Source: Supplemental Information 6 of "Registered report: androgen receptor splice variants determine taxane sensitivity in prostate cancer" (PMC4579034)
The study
The report is a plan to repeat a mouse xenograft experiment from a 2014 Cancer Research paper. Tumours from two prostate cancer lines, LuCaP 86.2 and LuCaP 23.1, which carry different forms of the androgen receptor (AR), are to be treated or not with docetaxel, a drug that stabilises microtubules. The 2014 study also used cultured cells to look at the location of AR variants and the effect of drugs acting on microtubules.

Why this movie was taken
The text does not describe it. It probably comes from the cell imaging of the 2014 study. It is a single panel, one green fluorescence channel on a dark field, 13 frames, showing what is presumably one cell. The green may be a fluorescently tagged AR form, but this is not stated, nor are the variant, cell line, treatment or frame interval. No clock is printed. Scale bar 10 µm.

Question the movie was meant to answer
Not stated; probably, how is the green signal distributed in the cell, and does its distribution or brightness change over time?

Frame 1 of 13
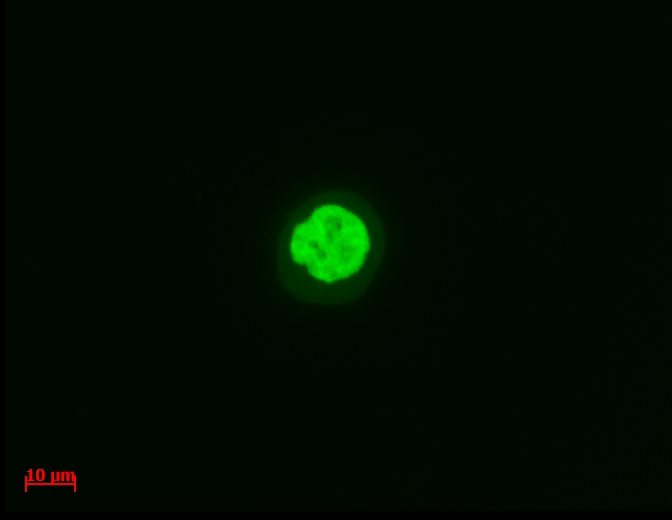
The tagged protein, presumably a form of the androgen receptor (AR), is already concentrated in the nucleus of a single rounded cell. The nucleus, about 16 µm across, far outshines the thin rim of cytoplasm, so nuclear import plus retention currently outweighs export. The weak cytoplasmic signal probably marks a small pool outside the nucleus, though out-of-focus nuclear light could add to it. Within the nucleus the protein spreads through the nucleoplasm in a slightly mottled pattern and is depleted from a few patches, probably nucleoli. The notched outline shows an indented nucleus.

In other work, full-length AR waits in the cytoplasm bound to chaperones until androgen binds; it then travels along microtubules, at least partly by dynein, and enters through nuclear pores using importins. Splice variants lacking the ligand-binding domain can enter without hormone. The 2014 study reported that ARv567 still depends on microtubules, whereas AR-V7, which lacks the hinge region, does not, which would help it escape taxanes.

The movie probably asks whether this distribution holds or shifts. One frame cannot identify the variant or show a drug effect: nuclear accumulation fits hormone-activated AR or a constitutively nuclear variant. It is also uncertain that the frames are time points rather than focal planes.

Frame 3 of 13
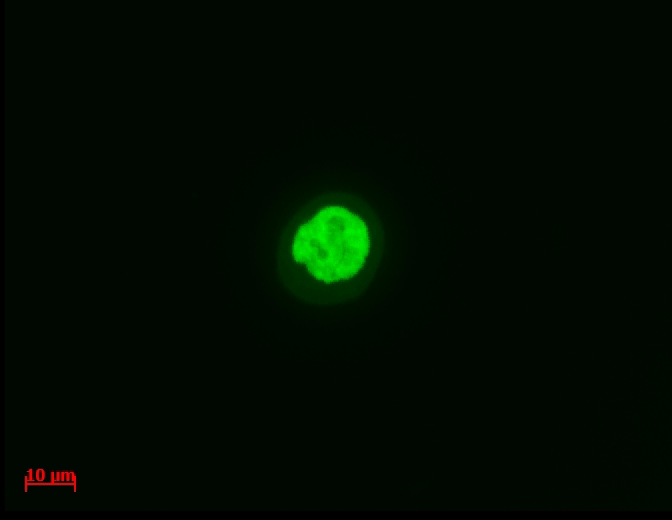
The tagged protein stays almost entirely nuclear over these three frames. Nuclear signal is steady and the cytoplasmic rim dims by only a few percent, so there is no convincing net import or export. A steady level does not mean the molecules are still: in other work, bleached nuclear AR signal recovers with a half-time of seconds [PMC9398446] while its overall distribution holds.

The nucleus keeps its side indentation and the same set of protein-poor patches in the same arrangement, though the whole nucleus may have turned by about 3°. That persistence supports real compartments that hold less of the protein than their surroundings, most likely nucleoli; they still show roughly three quarters of the surrounding signal, some of it probably from above and below. The darkest spots within them soften, and the nuclear outline narrows very slightly. Protein entering the patches or small nuclear movements could do this, but so could a slight change in focal plane. The cell margin draws in slightly beside the widest cytoplasm, which is too little to call a shape response.

The interval therefore shows stable nuclear retention, without revealing whether microtubules are needed to maintain it.

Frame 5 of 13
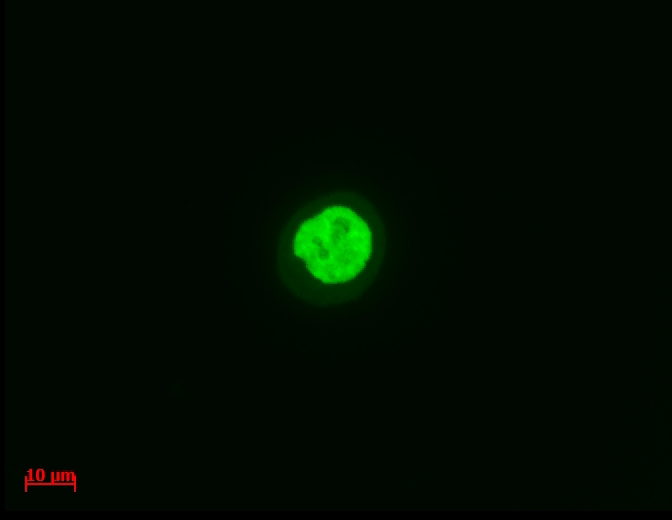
The nucleus turns while it keeps its load of tagged protein. Both indentations and the nuclear texture swing clockwise together by about 7–8° over these two steps, whereas the cell margin turns little, if at all. The nucleus is therefore probably rotating inside the cell, although rolling of the whole cell is hard to exclude because its outline is nearly round. In isolated epithelial carcinoma cells, nuclei rotate in this way through actomyosin, even when microtubules are removed [PMC12387757]; nothing here marks the force.

The larger protein-poor patch near the nuclear edge becomes somewhat darker, a faint line through the nucleoplasm on the far side fades, and the side indentation becomes slightly shallower, giving the nucleus a smoother outline. The patch's return to stronger contrast weakens the earlier suggestion that protein was entering these compartments. An in-plane turn alone does not change contrast, so a small tilt or focus change, or real relaxation of the envelope, may accompany it.

Cytoplasmic and nuclear signal both hold steady, so retention continues while the nucleus moves, and nothing here indicates a drug response.

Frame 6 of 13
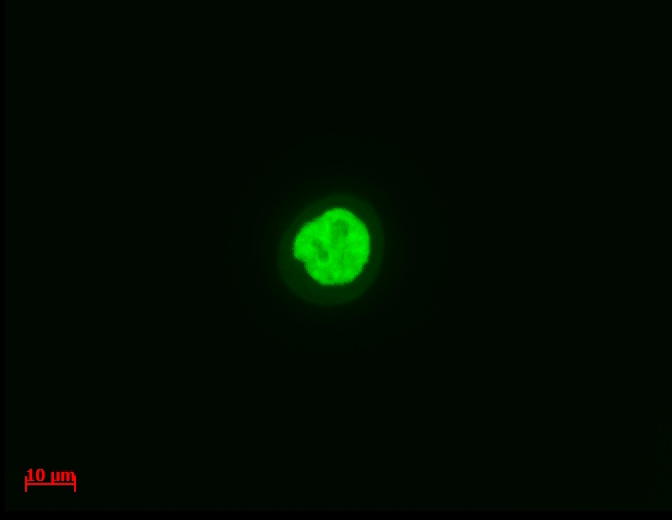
The tagged protein remains held in the nucleus, with the cytoplasmic rim still faint and no visible net export. The nucleus steps about half a micrometre away from the cell edge nearest the larger protein-poor patch, and the cell as a whole shifts about half as far the same way, while the rotation slows to about 1°. Its interior partly reverts to its earlier appearance: the larger patch loses contrast, the paired patches blur into one elongated patch, and the side indentation sharpens again.

This reversal weakens the idea in the last note that the nuclear envelope was relaxing, and gives little support to progressive nucleolar remodelling. Nuclear and cell outlines also shrink together by about 3%, as expected if the optical section crosses a rounded cell at a slightly different level. A small focus shift or rocking of the nucleus is therefore the likeliest cause of the changed appearance, although slight cell contraction cannot be excluded. The protein-poor compartments keep their relative positions, so the nucleus's internal organisation appears stable while the protein stays around them.

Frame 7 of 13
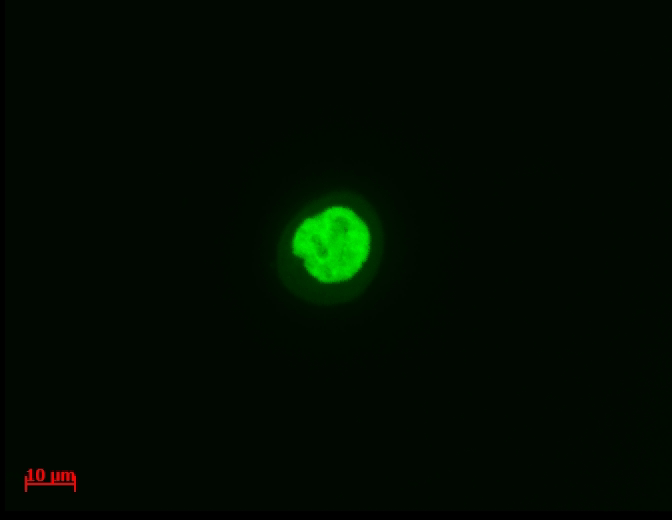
The cell still holds the tagged protein in its nucleus, and the cytoplasmic rim is no brighter, so no net export appears halfway through the series. Small amounts leaving such a bright nucleus could be hard to see there, but accumulation in the thin, dim rim should be easier to detect.

The nucleus keeps its size and moves back about half a micrometre toward the cell edge near the larger protein-poor patch, undoing its last step, and the cell shifts partly with it. This is to-and-fro movement, not travel. The nucleus also turns another 2–3° clockwise, bringing its total to about 14° since the first frame, so the rotation is more consistent than the displacement. The cell outline regains a little of its earlier extent, which argues against the progressive contraction left open in the last note.

A small protein-poor spot near the opposite nuclear edge becomes clearer, and a second shallow indentation sharpens. With the other patches holding their arrangement, slight nuclear rocking or a new focal level is likelier than new compartments forming. Cytoskeletal forces could turn and nudge the nucleus this way, but the movie has no marker for them.

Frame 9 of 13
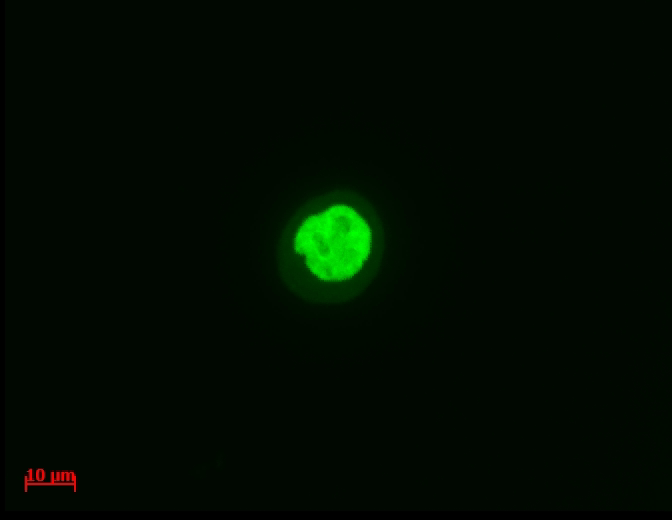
The cell brightens slightly as a whole: tagged-protein signal rises by about 5% in both the nucleus and the cytoplasm, while the background stays flat. The nuclear-to-cytoplasmic ratio is unchanged, so the protein is not moving between compartments. Continued synthesis of the tagged protein, shared between the two compartments as before, would look like this; so would a small change in focus or illumination.

The nucleus shifts by a little under half a micrometre toward the cell edge near the larger protein-poor patch. The whole cell moves about a quarter of a micrometre with it, so movement inside the cell is only about 0.2 µm, comparable to the earlier jitter. The nuclear rotation has nearly stopped, at about 1° over these two steps.

The protein-poor compartments keep their arrangement. The paired patches look more and then less distinct, so their apparent joining is reversible and probably depends on the level viewed; it is not evidence of nucleolar fusion. The side indentation deepens very slightly, and the second one shows no clear change.

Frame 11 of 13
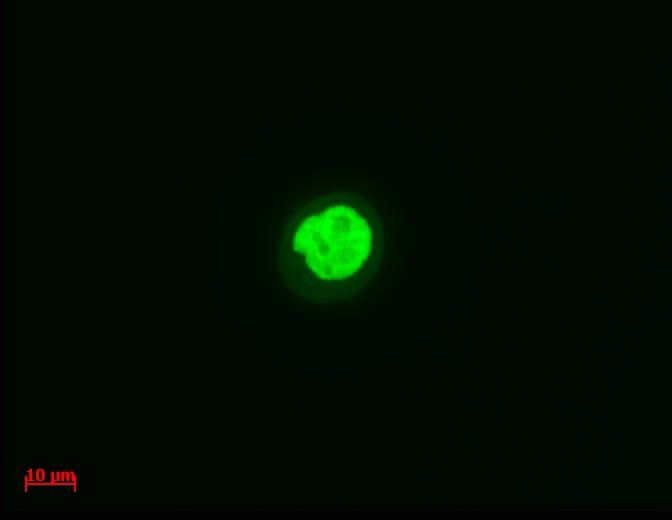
The nucleus continues to hold the tagged protein while the cell goes on brightening: signal rises by about 4–5% in the nucleus and 7% in the cytoplasm. The cytoplasm rises at least as much as the nucleus, so import from the visible cytoplasmic pool cannot be the source. More tagged protein being made remains a good explanation, with focus or illumination as the alternative; glow from the brighter nucleus may also add to the rim.

The nucleus steps back and then returns almost to where it began, and the cell makes much of the same movement, which weakens the case for directed nuclear transport. It turns by less than 1°, so the earlier rotation has paused.

The side indentation keeps its depth of about 0.9 µm, while the shallow second one deepens by about 0.1 µm. That is small enough for a new optical level through an already lobed nucleus, although a flexible lamina under cytoskeletal force would look similar. One of the paired patches fades toward the surrounding nucleoplasm while its partner stays dark, and the small spot near the opposite edge becomes clearer. The partners changing separately supports distinct, probably nucleolar, compartments.

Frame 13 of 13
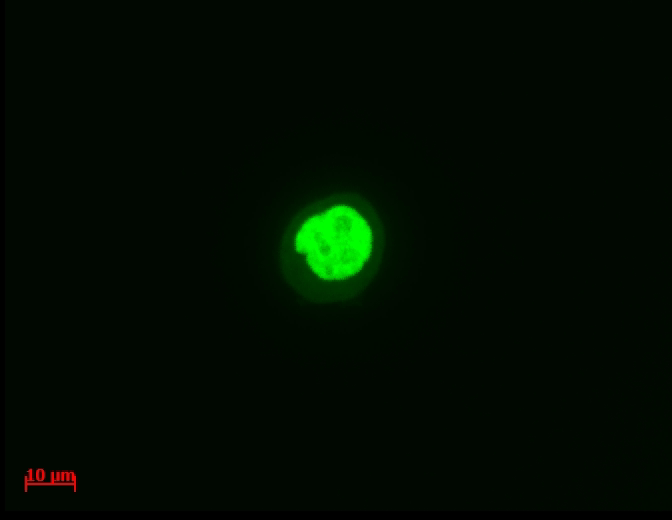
The cell ends the series with the tagged protein still concentrated in its nucleus, and both compartments brighten further. The nucleus rises by at least 6%, a minimum because about a fifth of it is now saturated, and the cytoplasm by about 9%. The rim does not dim in exchange, so this gives no good evidence of renewed import. Since about frame 7 the whole cell has gained signal, which fits continued synthesis of the tagged protein, though slow drift in focus or illumination cannot be ruled out.

The side indentation keeps its depth, while the second one flattens by about as much as it deepened before, which weakens the case for progressive envelope folding. The known patches keep their arrangement, and the broad, faint one on the far side, present since the first frame, looks clearer mainly because the nucleoplasm around it saturates. The nucleus turns by about 2° and back, so the rotation does not resume.

Across the series, the nucleus retains the protein without visible net redistribution, through a turn of about 15°. That fits either hormone-activated AR or a constitutively nuclear variant. Without a known treatment, frame interval or microtubule marker, it cannot show taxane resistance or microtubule independence.

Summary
A nucleus keeps AR when import through its pores and binding inside outweigh export. In other work, full-length AR needs androgen to accumulate there, whereas variants lacking the ligand-binding domain need none; ARv567, but not AR-V7, reportedly depends on microtubules [PMC9398446], although another group found ARv567 import insensitive to low taxane doses [PMC4695123]. Here a single rounded cell holds the tagged protein, presumably an AR form, in its nucleus from frame 1 to frame 13, about five times brighter than the cytoplasm. The protein fills the nucleoplasm but is reduced by a fifth to a third in several patches, probably nucleoli, which keep their arrangement.

The nucleus turns clockwise by about 14° from frame 1 to frame 7, then nearly stops. It also jitters by up to half a micrometre, partly with the whole cell. From about frame 7 the whole cell brightens: by frame 13 the nucleus has gained at least 18% and the cytoplasm about 26% over frame 5. Its indentations vary by only a few tenths of a micrometre. No frame interval is given, so no rates follow.

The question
The movie partly answers it. The protein's distribution is clear: strongly nuclear, weak in cytoplasm and reduced in probable nucleoli in all 13 frames. It does not visibly redistribute between nucleus and cytoplasm. Brightness does change: both compartments rise together late in the series over a flat background. That fits continued synthesis of the tagged protein better than import, but focus or illumination could contribute, and saturation hides part of the nuclear rise.

The frames are very probably time points: the nucleus turns without sweeping through focus, and a companion movie of the same length shows tagged protein gathering in a nucleus as cells round up. The movie does not reveal why the protein stays nuclear. Without the AR form, hormone state, treatment or a microtubule marker, it cannot separate androgen-driven from constitutive localisation, or test taxane sensitivity.

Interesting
1. The nucleus rotates early while the nearly round cell margin turns little, and its side indentation faces the widest cytoplasm throughout. In isolated epithelial carcinoma cells, actomyosin rotates the nucleus and microtubules are not needed [PMC12387757], but in many cells the centrosome and Golgi sit in such a hollow, so microtubules may also pull. The turn is clear, the cause a guess. Actin, tubulin and centrosome labels, with and without docetaxel or a myosin inhibitor, would test it.

2. The nuclear protein looks mottled, without obvious sharp foci. In other work, agonist-bound full-length AR forms many fine nuclear foci [PMC2572143], whereas AR-V7 reportedly does not [PMC11506798], so this cell may have a variant or a weakly chromatin-bound state. Confidence is low, because limited resolution throughout and saturation in the last frames could hide foci. Unsaturated high-resolution imaging and photobleaching recovery, with androgen or antagonist and known variants, would distinguish these.

3. Nucleus and cytoplasm brighten together from about frame 7, while the nuclear outline shrinks by only about 2%. Such mild shrinkage is too small to explain a rise of this size, and import alone would dim the cytoplasm. New synthesis is the likeliest biological cause, with moderate confidence. Blocking translation, and an inert reference fluorophore to control focus and illumination, would decide.

